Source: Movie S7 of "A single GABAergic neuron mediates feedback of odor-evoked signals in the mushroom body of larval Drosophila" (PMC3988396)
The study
The authors examine GABA-containing innervation of the mushroom body calyx, its odor input region, in third-instar Drosophila larvae. They use anatomical markers, contact labelling and live calcium imaging with odors.

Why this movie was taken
It is part of the calcium imaging of the larval APL neuron, a GABAergic neuron with branches in the calyx. The view is one calyx of a wandering third-instar larva. NP0732-GAL4 drives the calcium sensor GCaMP3 (shown in grey, brighter when calcium rises) in this neuron; LexAop-GAL80 under MB247-LexA is included to prevent sensor expression in Kenyon cells, the mushroom body's intrinsic neurons. A puff of ethyl acetate is given. Single panel, spinning-disc confocal, 40x air objective. The general protocol is 2 s rest, 2 s odor, 2 s recovery; the frame interval, the exact puff frames and the scale are not given for this file. No clock or scale bar is visible in the frames supplied.

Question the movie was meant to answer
Does calcium in this neuron's calyx branches change during the recording, and if so when and where in the calyx?

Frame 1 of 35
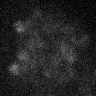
The calyx is where olfactory projection neurons hand odor information to the mushroom body. In the larva, their boutons end in a few dozen glomeruli, each ringed by claw-like dendrites of Kenyon cells. Any one odor excites only some projection neurons, and Kenyon cells respond sparsely. The larval APL neuron, a single large GABAergic cell per hemisphere, branches through both the calyx and the lobes. Other work suggests it is driven by Kenyon cells and inhibits them in return, which would help keep odor responses sparse and distinct. GCaMP3 here reports calcium in its calyx branches. The ethyl acetate puff asks whether those branches are recruited, and whether calcium rises in a few glomeruli, as a local odor input might produce, or throughout the calyx, as activity spreading through the neuron would.

For now the neuron appears to be at rest, as the protocol's opening rest period would predict. Its arbor gives a weak, grainy signal across the calyx, with a few brighter patches mainly toward the periphery and a dimmer interior. These patches probably mark denser branches or more sensor, perhaps around individual glomeruli; a single frame cannot separate that from locally higher calcium. This is the baseline for judging any response.

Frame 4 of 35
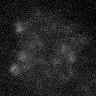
The neuron's calyx branches show no calcium response yet. The same peripheral patches stay in place at about the same strength through all four frames, and the interior remains dim. The small differences between frames are grain-level flicker, with at most a slight overall fade of 2 to 3% that bleaching could explain, so they do not indicate activity or inhibition.

The patches' persistence favours the structural reading of the baseline, in which they mark denser branches or more sensor, probably around glomeruli. Brief spontaneous calcium events would be expected to come and go, although a steady, locally higher resting calcium is still possible. The frame interval is not given, so the puff cannot be placed on this record. A quiet arbor here is what the protocol's opening rest period predicts, before odor-driven projection neurons and Kenyon cells would recruit the neuron.

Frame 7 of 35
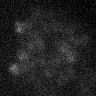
The neuron's calyx branches still show no calcium response. The peripheral patches and the weaker interior branches hold their places through frame 7, while the whole arbor fades by about 6% from frame 4. The centre of the calyx looks slightly darker, but this is close to the grain. Bleaching or a small focus shift could produce such a fade, so it is not evidence that the neuron is being inhibited.

The unchanged pattern gives a usable baseline: neither a single glomerulus-sized patch nor the whole arbor brightens on its own. This suggests that Kenyon cells and projection neurons are giving the neuron little phasic drive at rest, although GCaMP3 responds weakly to small calcium changes and could miss low-level activity. If the odor has already arrived, it has not yet reached this neuron as measurable calcium.

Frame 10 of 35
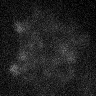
The neuron's calyx branches remain at resting calcium, with no rise in any glomerulus-sized patch or across the arbor through frame 10. The peripheral patches keep their places, while the arbor has become about 12% fainter than in frame 1, with the loss shared by bright patches and interior alike. A shared, gradual decline is what sensor bleaching would probably produce. A small drop in the neuron's resting calcium cannot be excluded, but nothing here marks an onset that would point to inhibition.

This fade means that a later response should be judged against a falling baseline, so a weak rise could be partly hidden. It also makes the patches' pattern more informative than their absolute strength: since the pattern is unchanged, no group of glomeruli appears to be receiving more drive than the rest.

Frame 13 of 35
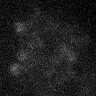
The neuron's calyx branches still show no calcium rise through frame 13, and the fade continues. The peripheral patches keep their places but are 7 to 10% fainter than in frame 10, as is the arbor as a whole, now about 20% below frame 1. No glomerulus-sized region has been recruited on its own, and there is no sudden drop that would mark the start of inhibition. The decline has not slowed, as simple bleaching often would, so focus drift or a slow fall in resting calcium may add to it.

A silent arbor at this point would not mean the neuron ignores ethyl acetate, because the puff frames are not given. The odor must reach the receptor neurons, and activity must then pass through projection neurons and probably Kenyon cells before this neuron is driven. GCaMP3 adds its own lag, so an odor that had already arrived might not show yet.

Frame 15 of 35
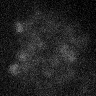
The neuron starts to respond: GCaMP3 stops fading and turns upward in frame 14, then brightens clearly in frame 15, to about 16% above the level just before. Frame 14 looks like baseline by eye, with a gain of only about 5% over frame 13. In frame 15 the peripheral patches, the branches linking them and the weaker interior branches all gain, by roughly 10 to 24%. The dark core gains least in absolute brightness but about as much in proportion. No glomerulus-sized region lights up alone, and the arbor does not shift, so movement is an unlikely cause.

Such a shared start would fit depolarization spreading through the arbor, or many inputs acting together, better than drive at one or two glomeruli. Neighbouring frames share grain as if averaged over about three, so the true onset is known only to about one frame, and its delay from the odor cannot be read.

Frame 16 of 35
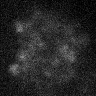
The neuron's calcium is rising fast: in frame 16 GCaMP3 reaches about 36% above its level just before the response, a larger step than the one in frame 15. The peripheral patches, the branches between them and the weaker interior branches all brighten. The core stays dimmest but gains in similar proportion. The branches keep their places, and tissue just outside the calyx does not brighten with them, which makes movement, focus or a change in illumination unlikely.

Branches on opposite sides of the calyx gain together, so the neuron is probably being depolarized across much of its arbor, opening voltage-gated calcium channels widely. In adult flies and locusts, the equivalent neurons are non-spiking (PMC7541083) and would signal by graded depolarization; whether the larval neuron does the same cannot be read here. Kenyon cells, projection neurons or both could supply the drive. If calcium triggers GABA release from these branches, inhibition could reach many glomeruli, but release is not measured.

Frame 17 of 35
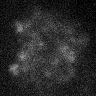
The neuron's calcium is still climbing steeply: in frame 17 GCaMP3 is about 50% above its level just before the response. The step is nearly as large as the one before it and is seen in the peripheral patches on both sides, in the weaker branches between them and, in proportion, in the dimmer core. There is no sign of a plateau yet. The patches remain in place, so the case for a response across the whole imaged arbor is now strong.

A steady rise like this means that calcium entry is outpacing its removal, probably because odor drive continues, although the sensor's slow kinetics and the averaging of neighbouring frames smooth the record. The same smoothing limits what can be said about order: branches on all sides rise within about a frame of one another, so the near-simultaneous gain cannot show where the input arrived.

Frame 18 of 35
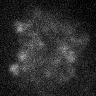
The neuron's calcium keeps climbing at nearly the same pace. In frame 18, GCaMP3 is about 70% above its level just before the response, with clear gains in the peripheral patches on both sides of the calyx, in the branches between them and in the interior. Proportional gains are large everywhere, so this is a response of the whole imaged arbor.

In other larval work, ethyl acetate strongly excites Or42a and Or42b receptors and recruits more as concentration rises (PMC4197443), and each projection neuron usually serves one or two calyx glomeruli. A rise spread this widely therefore probably reflects pooled drive. In the larval connectome, Kenyon cells contact this neuron in both lobes and calyx, while its synapses onto them are confined to the calyx (PMC5856778), so lobe activity could travel back to these branches. Blur from out-of-focus branches could widen the rise. The brightest patches need not be the most strongly driven: with more sensor or membrane, they gain more signal for the same calcium change. The dim core may simply hold few of this neuron's branches.

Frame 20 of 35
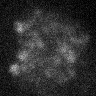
The neuron's calcium reaches about 80% above its level just before the response, and the climb is slowing toward a peak. Through frames 19 and 20, GCaMP3 still gains in the peripheral patches on both sides of the calyx and in the branches between them, but each step is about half the one before. No patch breaks away from the rest, so the response remains shared across the arbor.

The slowing means that calcium entry is coming into balance with pumping and buffering. The drive may be settling as receptor neurons and projection neurons adapt, or the puff may be ending; the file does not say which. Feedback could also contribute: if Kenyon cells excite this neuron and its GABA restrains them, the loop would tend to limit its own drive. This movie cannot separate these possibilities. A climb lasting about six frames suggests sustained drive rather than a single brief burst, although slow sensor kinetics could stretch one.

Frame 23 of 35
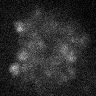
The neuron's calcium has passed its peak and begun to fall. From frame 21 to 23, GCaMP3 slips from about 81% to 68% above the level before the response, with the loss growing each frame. The decline is visible in the interior branches beside the dark core, in the paired patches and in the weaker branches along the margin. The two brightest peripheral patches keep their places and have lost little so far. Because the decline is shared and accelerates over several frames, it is more than grain, although bleaching or a slight focus change may add to it.

Calcium removal now outpaces entry across much of the arbor, as expected if depolarization is weakening. The drive may be fading through adaptation or inhibitory feedback, or because the odor has ended; without the puff frames these cannot be told apart. GCaMP3's slow decay means calcium itself could have started falling some frames earlier.

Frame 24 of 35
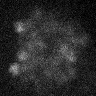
The neuron's calcium is now falling steadily, with no rebound to suggest that frame 23 was a passing dip. In frame 24, GCaMP3 drops by more than in any of the preceding frames, leaving about 70% of the rise. The interior branches, the paired patches on the side opposite the brightest ones and the bright peripheral patches all dim, although the brightest marginal patch lags a little.

No glomerulus-sized region stays active while the rest fades, so the recovery, like the rise, is shared across the arbor. The slight lag of the brightest patch need not mean that it is holding more calcium: local differences in channels, pumps or buffering by more sensor could delay its fall by a frame. An accelerating loss of this kind suggests that excitatory drive is being withdrawn, with GCaMP3 following after its own delay. Whether this follows the end of the odor or adaptation to it cannot be read without the puff frames.

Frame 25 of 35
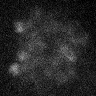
The neuron's calcium is falling at its fastest, and the brightest peripheral patches share fully in the loss. In frame 25, GCaMP3 drops to about half of its rise across the arbor: in all three bright patches, in the interior branches beside the dark core and in the paired patches on the opposite side. All the branches keep their places and none brightens. This weakens the possibility that the brightest patches were holding calcium while the rest recovered.

The fall takes several frames, as expected if pumps and exchangers clear calcium while the sensor releases it slowly, with some bleaching added. From half-rise to half-fall the response has lasted about nine frames, but its duration in seconds is unknown because the frame interval is not given. If GABA release follows calcium here, inhibition in the calyx would be easing too, but this movie does not measure it.

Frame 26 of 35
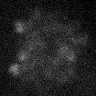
The neuron's calcium is still falling across its calyx branches, at about the same fast rate as in the previous frame. In frame 26, only about a third of the rise remains. GCaMP3 is dimmer in the interior branches beside the dark core, in the paired patches on the far side and, just as clearly, in the bright peripheral patches. These structures stay in place, so movement within the plane does not explain the shared loss, although bleaching adds a little to it.

A loss this uniform suggests that the whole arbor is losing its excitatory drive together, rather than one set of inputs shutting off before another. Some olfactory neurons fire again when an odor stops, but no calcium rise suggests such an off response here so far. Bleaching has probably lowered the baseline itself, so the true fraction of the response that remains may be larger than the brightness implies.

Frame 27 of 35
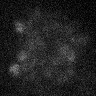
The neuron's calcium is still falling quickly, and the weaker branches are sinking toward their resting, barely visible state. In frame 27, GCaMP3 is within about 15% of its level before the response. The interior branches around the dark core, the paired patches on the far side and the bright peripheral patches all lose signal, and all stay in place. The bright patches remain the most visible parts of the arbor because they also started brightest, which supports the view that they mark dense branches or more sensor rather than sites where the odor drives the neuron hardest.

The fall is smooth, with no abrupt step, as expected if GCaMP3 and the neuron's own calcium clearance filter the loss of drive. It is much faster than the fade seen before the response, so bleaching can explain only a small part of it. Full recovery cannot yet be claimed.

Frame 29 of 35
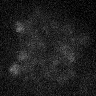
The neuron's calyx branches return to about their brightness before the response, and the fall is slowing. Across frames 28 and 29, GCaMP3 dims in all three bright peripheral patches, in the paired patches across the calyx and in the weaker interior branches. The patches keep their places, and none holds its signal for long while the others fade. The bright patches reach their earlier level only one or two frames after the interior, which argues against lasting local drive at a few glomeruli.

The slowing suggests that the odor-driven input has largely ended, so the remaining fall would reflect calcium clearance and slow release from the sensor, plus bleaching. Most of the response has therefore gone. Bleaching prevents equating that brightness with resting calcium: if the fade seen before the response continued, some calcium above rest, perhaps a third of the rise, could still remain.

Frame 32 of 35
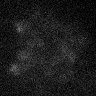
The neuron's calyx branches are in the tail of their recovery, with no second calcium rise. From frame 29 to 32, GCaMP3 fades by about another 14%, in the peripheral patches, in the paired patches across the calyx and in the interior branches, some of which now barely stand out from the grain. The patches remain in place, though their edges look softer, so a slight focus change may contribute.

This loss is slower than the main fall but faster than the fade before the response. Slow calcium clearance and release from the sensor may therefore still contribute, while tissue just outside the calyx also dims, as bleaching or focus drift would produce. A dip below resting calcium, as hyperpolarization might cause, cannot be excluded, but nothing here singles it out. The absence of renewed brightening argues against a strong off response or lasting reverberation between Kenyon cells and this neuron in this interval.

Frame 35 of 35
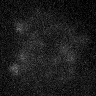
The neuron's calyx branches end the recording quiet. GCaMP3 reaches its lowest level in frames 33 and 34, then brightens by about 5% in frame 35 in most peripheral patches, the paired patches and the interior branches. A gain this small in the last frame cannot be told apart from a focus change, so it is not a second response, although it could be the start of one. The levelling suggests that calcium clearance is largely complete, although bleaching hides the true resting level.

Across the movie, calcium turned upward at frames 14 to 15, GCaMP3 peaked about 80% above its level just before at frame 20 and then returned to that level by frame 29, with all imaged branches taking part. This fits ethyl acetate recruiting the neuron broadly, probably through pooled input spreading along its arbor, and would suit calyx-wide feedback inhibition. A single trial without the exact puff frames or an air-puff control cannot prove odor caused it, and GABA release was not measured.

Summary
Projection neurons bring odor signals into calyx glomeruli and excite Kenyon cells. The GABAergic APL neuron branches among these glomeruli and, in other work, is driven by Kenyon cells and inhibits them in return; in the larva its synapses onto Kenyon cells lie only in the calyx (PMC5856778). Through frame 13 its calyx arbor showed no calcium rise: GCaMP3 faded by about 20%, probably largely from bleaching, and persistent peripheral patches probably marked denser branches or more sensor. Calcium turned upward at frames 14 to 15, climbed steeply through frame 18 and peaked at frame 20, when GCaMP3 was about 80% above its level just before. It fell fastest at frames 24 to 27 and was back at that level by frame 29. The response lasted about nine frames at half height. No second response followed, apart from an unexplained 5% gain in frame 35. The neuron was probably depolarized across much of its arbor by pooled odor-driven input, then calcium was cleared as drive weakened. Spread of depolarization and GABA release were not measured.

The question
Yes, calcium changes, rising once and then falling. Frames 13 and 20 show the rise most clearly; frames 26 and 29 show the recovery. The peripheral patches, the branches between them, the interior branches and even the dim core all take part, each by roughly 65 to 110%, and their half-rises fall within about one frame of each other. The core gains least only in absolute brightness. No glomerulus-sized region responds alone, and tissue just outside the calyx dims steadily instead, so the rise is not a change in illumination. Timing in seconds is unknown: the puff frames and frame interval are not given, and the false-color version of this recording runs 19 frames beyond this one, so these 35 frames need not span the 6 s protocol. In those extra frames no comparable rise returns. Out-of-focus light may exaggerate the spread, and one trial without an air control cannot prove that ethyl acetate caused it. The study's pentyl acetate recording also turns upward at about frame 15, which supports a response locked to the puff.

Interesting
First, the two odors may drive the neuron for different times. Pentyl acetate peaks at frame 18 and lasts about five frames at half height, against frame 20 and nine frames here. If the frame intervals match, the sensor's slow decay alone does not set the ethyl acetate time course; longer odor drive or weaker feedback could. Confidence is low, with one trial each. Valve signals, repeated trials and blocking Kenyon cell output would test this.

Second, proportional gain differs between branches: about 100% in the interior branches, against 70 to 75% in two of the brightest peripheral patches, one of which also recovers about a frame late. In adult flies APL activity in the calyx is partly local, strongest near the active projection neuron boutons (PMC8741211), so local input may shape a shared response here too. Confidence is low to moderate, given background and resting signal. A co-expressed calcium-insensitive marker, repeated trials and several odors would test this.

Third, the arbor ends about 15 to 20% fainter than just before the response, even in its brightest patches. Tissue outside the calyx fades too, so bleaching or focus drift is likely, and simply continuing the early fade would predict an even dimmer end. Calcium below rest is therefore possible but not needed. Confidence in the dimming is high, in its cause moderate. Odor-free recordings and voltage imaging would separate these.

